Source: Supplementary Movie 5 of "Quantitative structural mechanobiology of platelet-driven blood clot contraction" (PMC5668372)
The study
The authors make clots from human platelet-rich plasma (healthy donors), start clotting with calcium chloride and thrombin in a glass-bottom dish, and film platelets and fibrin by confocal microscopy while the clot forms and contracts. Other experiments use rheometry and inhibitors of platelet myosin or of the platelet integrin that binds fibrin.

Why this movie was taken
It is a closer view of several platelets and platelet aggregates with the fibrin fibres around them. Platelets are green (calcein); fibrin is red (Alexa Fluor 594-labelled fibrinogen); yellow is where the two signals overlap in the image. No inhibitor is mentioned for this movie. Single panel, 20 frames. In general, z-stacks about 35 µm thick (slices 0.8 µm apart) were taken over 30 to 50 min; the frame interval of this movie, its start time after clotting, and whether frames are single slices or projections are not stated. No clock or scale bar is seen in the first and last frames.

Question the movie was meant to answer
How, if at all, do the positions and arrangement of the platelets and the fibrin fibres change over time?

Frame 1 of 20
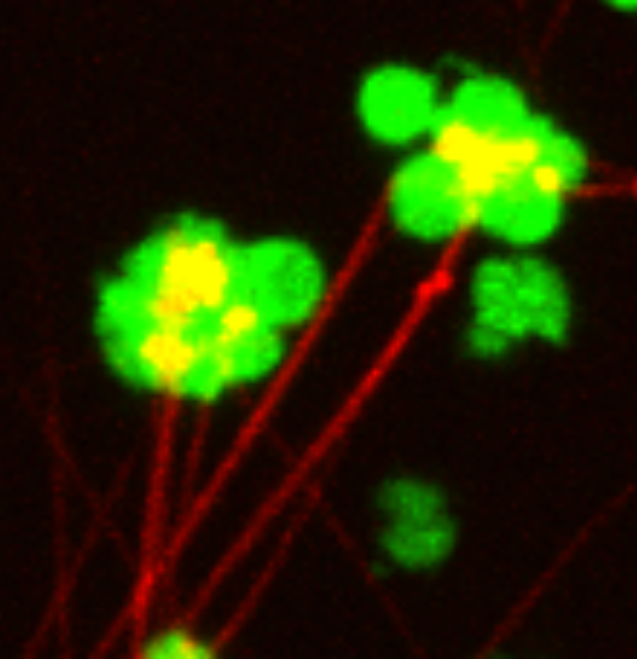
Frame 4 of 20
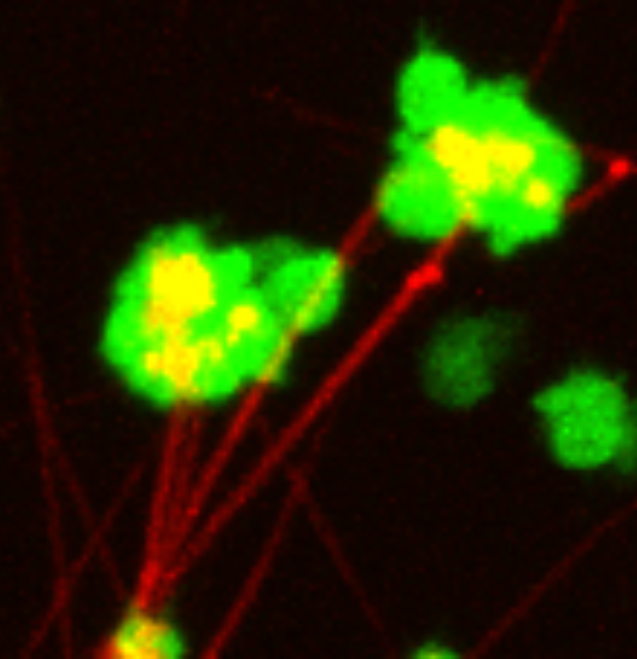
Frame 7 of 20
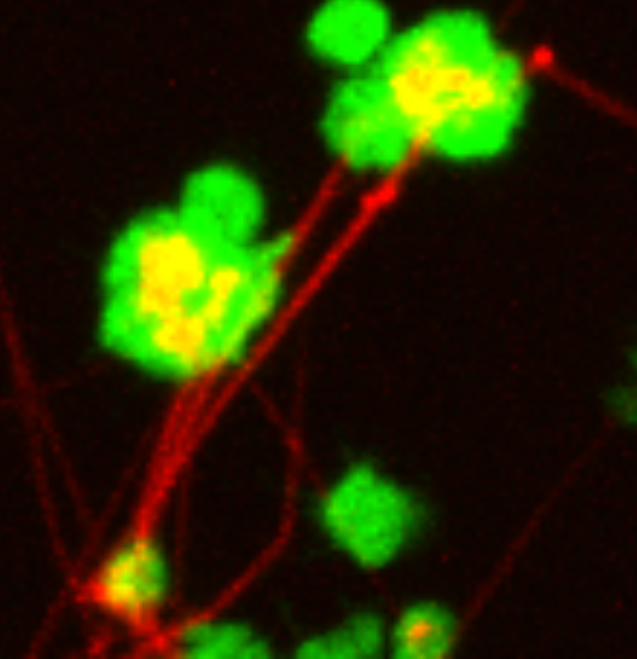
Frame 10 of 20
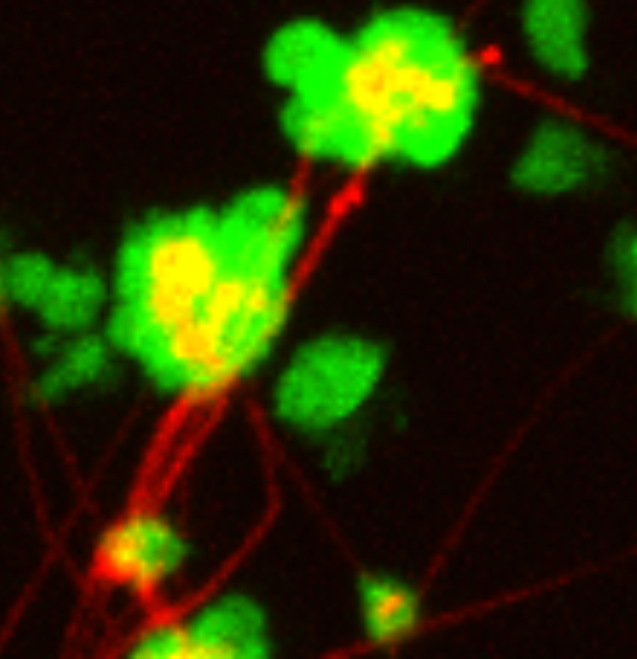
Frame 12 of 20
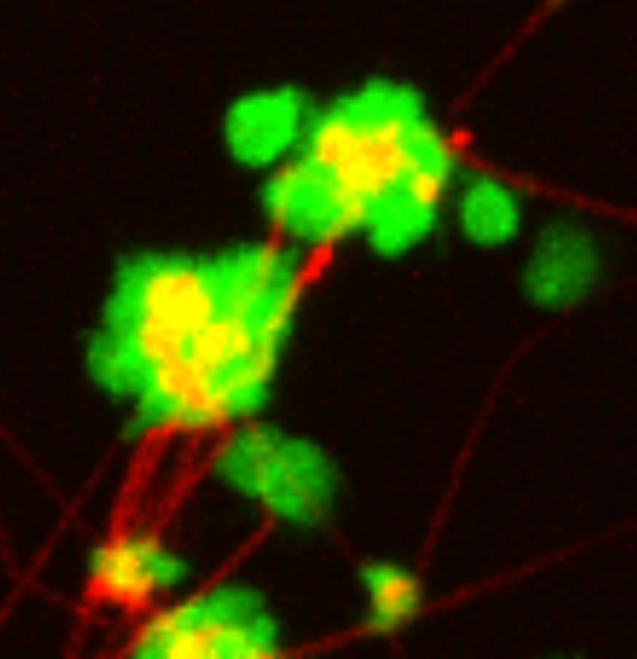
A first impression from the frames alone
Sideways docking onto passing bundles precedes end-to-end contraction. Frames: at the start the two long bundles pass beside the lower-left aggregate. By eye, from frame 1 to 7 the aggregate's offset from the upper-aggregate-to-lower-body line falls by about a third and the axis between the two cores turns steeper, yet the core spacing and the length of that line hardly change. The first bundle is overlapped by the side platelet and then the main body in frames 4 to 6. The second meets the margin around frames 7 to 8, and core spacing starts to fall from about frame 8. Inference: contraction may have two stages. Platelets first pull transversely, which bends a long bundle easily, and so place themselves in series on the load path; only then does axial shortening become visible. This gives a possible structural reason for the lag, with no need for a change in motor activity. Rotation or depth shift could mimic part of it.

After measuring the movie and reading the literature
Clump swings sideways while its anchor link shortens
In the one event filmed, a platelet clump swings sideways onto neighbouring fibrin bundles before it visibly closes on the next clump, but the link to its own anchor is already shortening during that time, so the sequence does not show a separate 'sideways first, lengthwise later' stage.

The tests that would settle this, depth from z-stacks, many aggregate pairs and inhibitor movies, cannot be run on these files. What follows rests on one event.

Two platelet aggregates are tied by fibrin bundles to a small platelet body below them. The first reader saw the lower-left aggregate move sideways onto the bundles of the upper one before the two closed in, and proposed two stages: transverse pulling, then lengthwise shortening.

The motion is real. From frame 1 to 7 the lower-left aggregate's distance from the line joining the other two bodies falls by a third, its axis turns by about 12 degrees, and spacing between the aggregates stays flat, then falls from frame 7 or 8. Contact with bundle 1 is earlier than stated, a graze in frame 1 and overlap in frame 2. Bundle 2 arrives in frames 7 to 9, together with the start of closing, so they cannot be ordered.

The proposed separation of stages is not supported. The aggregate's own link to the lower body shortens during docking. Using the body's top edge it loses 22% by frame 7, enough to predict more sideways approach than is seen. That figure leans on frames where the body is cut by the image edge. With the body fully visible, in frames 5 to 7, the link loses only 4 to 5%, with both landmarks, and accounts for about half to three quarters of the sideways approach. The rest comes from small changes in the other sides. Transverse pulling is likely to contribute: bundle 1 is embedded by frame 4 and later bent at the margin. Geometry cannot say which force acts. A bead on another fibre nears the upper aggregate in frames 3 to 7, but the bead on bundle 2 does not after frame 5.

In the one comparable movie, Movie 6, aggregates nearly in line approach from the first frames while straightening slightly, so both happen together. Movie 3 has no pair.

Depth is unknown, and time appears to be missing between frames 14 and 15.

The source paper shows this event in Fig. 3a and states that platelets pull fibres both transversely and lengthwise, bundling them and bringing cells together; Supplementary Fig. 2 adds only bulk counts. A later model has attached platelets carried passively into clusters. What is left as new is the timing of contact with bundle 2 in one event, with no test of cause.

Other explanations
1. Two separate stages as proposed. For: U-L flat until frames 7-8; its fall coincides with bundle 2 contact. Against: L-B shortening within stage one; bundle 1 contact 5-6 frames before the fall; no sideways-only phase in 1 of 1 comparable movie. 0.1.
2. Transverse pulling by L's filopodia as the main cause, without separate stages (the paper describes such pulling). For: bundle 1 embedded and bent; a process reaches it in frame 7; about a quarter to half of the offset loss in frames 5-7 is not from L-B. Against: larger share from L-B in all but one measurement set. 0.2 as main cause; about 0.7 as a contributor.
3. Rotation or depth shift. For: no z data, U changes shape. Against: three sides change differently and consistently with later fusion. 0.1.
4. Bundles coalescing upward from B. For: merge point climbs toward L. Against: a closing angle looks the same. 0.05.
5. Uneven frame interval: affects rates, not order.

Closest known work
Nearest: PMC5668372 (source; opened). Same event, both pulling directions, bundling and clustering; left as new is only the per-pair timing in one event.
PMC10449797 (opened, passages): 3D model with experiments; attached platelets are moved passively together as the network compacts and form clusters, high-strain bundles appear between clusters, lag phase reproduced. No sideways docking step in the passages read.
PMC7998474 (opened, passages): asymmetric forces and platelet distribution at clot scale; no bundle docking in the passages read.
PMC10131159 (abstract opening only): contraction from fibres that buckle; background.

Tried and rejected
Absolute displacements: the field drifts and jumps, so only relative distances are used. My first claim that L-B shortening by itself is enough: narrowed after a check, because with B fully visible it accounts for about half to three quarters. My by-eye distance from the bundle junction to L (305 to 284 px): withdrawn, the automatic measurement is noisy. Upward merging as proof of zippering: a closing angle looks the same. Claim that spacing falls before bundle 2 contact: within error. The bundle 2 bead (142 to 122 px, frames 1-5) as a shortening marker: flat afterwards, and U changes shape. Seven searches of titles and abstracts surfaced no account of docking before convergence.

